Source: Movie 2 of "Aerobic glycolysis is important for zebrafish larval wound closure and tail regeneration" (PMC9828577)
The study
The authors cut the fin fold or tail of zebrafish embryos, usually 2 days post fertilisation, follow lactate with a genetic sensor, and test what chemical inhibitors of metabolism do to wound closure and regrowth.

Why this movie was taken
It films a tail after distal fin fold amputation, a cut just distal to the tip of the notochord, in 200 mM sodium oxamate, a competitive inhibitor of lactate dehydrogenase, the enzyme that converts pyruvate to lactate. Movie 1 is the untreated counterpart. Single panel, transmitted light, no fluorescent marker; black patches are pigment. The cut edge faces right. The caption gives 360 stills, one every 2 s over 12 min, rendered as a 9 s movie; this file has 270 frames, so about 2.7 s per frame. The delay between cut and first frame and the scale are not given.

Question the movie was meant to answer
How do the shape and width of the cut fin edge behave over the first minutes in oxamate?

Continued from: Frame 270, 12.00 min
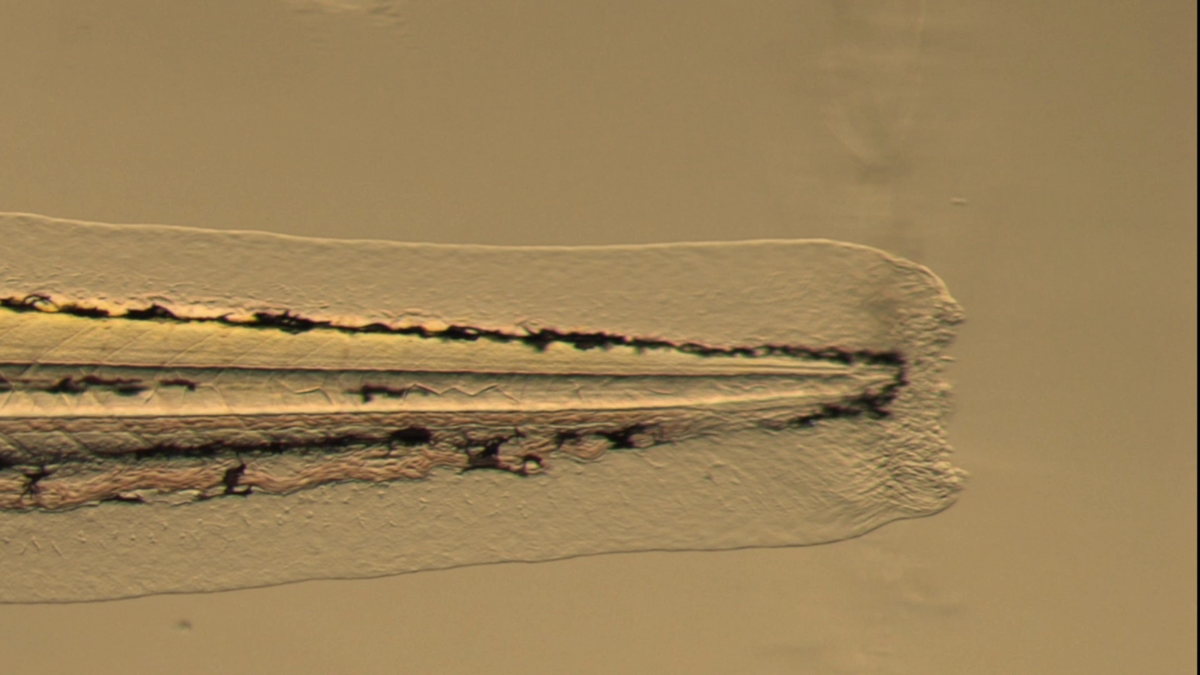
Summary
The fin fold is two epidermal sheets around mesenchyme and stiff actinotrichia. Without inhibitor, other work shows an actomyosin cable gathering such a cut edge, complete about 8 min after amputation (PMC3527495). Here the cut first spans the fold nearly straight, with flared corners (0.00 min), and changes little by 1.07 min. By 2.36 min its corners are only about 4% closer, but the fold just behind them is about 7% narrower and ventral ridges sharpen; the dorsal corner starts to extend distally. Narrowing at the edge is fastest between about 5.4 and 6.9 min: the corners converge, ridges crowd and the margin becomes deeply concave. It then slows, the fold behind the corners stops narrowing and widens slightly again, and by 9.95 min the dorsal corner is a rounded lobe, the ventral one is blunt and the notch near the midline has mostly filled. The shape holds to 12.00 min, with the cut edge 40 to 50% narrower. Near the trunk the fold does not narrow; it appears about 6% wider, probably because the tail rolls slightly. The change is therefore local. Actomyosin tension resisted by compressed epidermis and actinotrichia is my best explanation; myosin is not visible, and osmotic shrinkage at the wound remains possible.

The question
In presumed oxamate, the cut edge goes from straight and flared, through concave, to a blunt, nearly straight end little more than half as wide. It narrows slowly until about 4 min, fastest to about 7 min, and is near plateau from 10 min. It does not draw back toward the notochord. No seal can be confirmed, but untreated folds take up to an hour to seal (PMC3527495). Set beside the paper's untreated movie, this tail narrows later and less: about 10% against nearly 30% by 3.9 min, and 40 to 50% against roughly 65 to 70% by 12 min. The shape differs too, because the untreated edge closes into a smooth convex cap, without lasting concavity or crowded folds. So oxamate is associated with slower, distorted contraction, not abolished contraction. This rests on one tail each, with unknown delays after cutting. Lost lactate production and the hypertonic bath remain confounded; isosmotic baths alone curb the wound response (PMC7721437).

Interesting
Another lactate dehydrogenase inhibitor, GNE-140, at 0.4 mM, also goes with slow narrowing: about 30% by 12 min against about 50% in its solvent control, without deep concavity. The slowing may thus reflect lost lactate production, and the folded, concave edge the hypertonic bath. This is a guess from single tails. Compare equally concentrated sodium chloride or mannitol, imaging a myosin reporter, with and without a myosin inhibitor.

The edge narrows yet ends farther from the melanophores at the notochord tip, its corners by roughly a tenth of the starting cut width. The untreated edge also moves distally as it rounds, so this is not peculiar to oxamate. Tissue squeezed distally, crawling epidermis or an uncurling edge could each do it. I am fairly sure of the shape change, unsure of the mechanism. Track labelled basal and superficial cells in three dimensions.

The fold first narrows most just behind the corners, level with the notochord tip, and only later at the edge. The dorsal corner leads and rolls into a lobe, while the ventral half gathers dense ridges. Unequal actinotrichia, uneven tension, a tilted cut or tissue catching on the blade's score could explain this. One tail cannot show that it is typical. Repeat in many tails with labelled actinotrichia, and measure dorsal and ventral recoil after laser cuts.

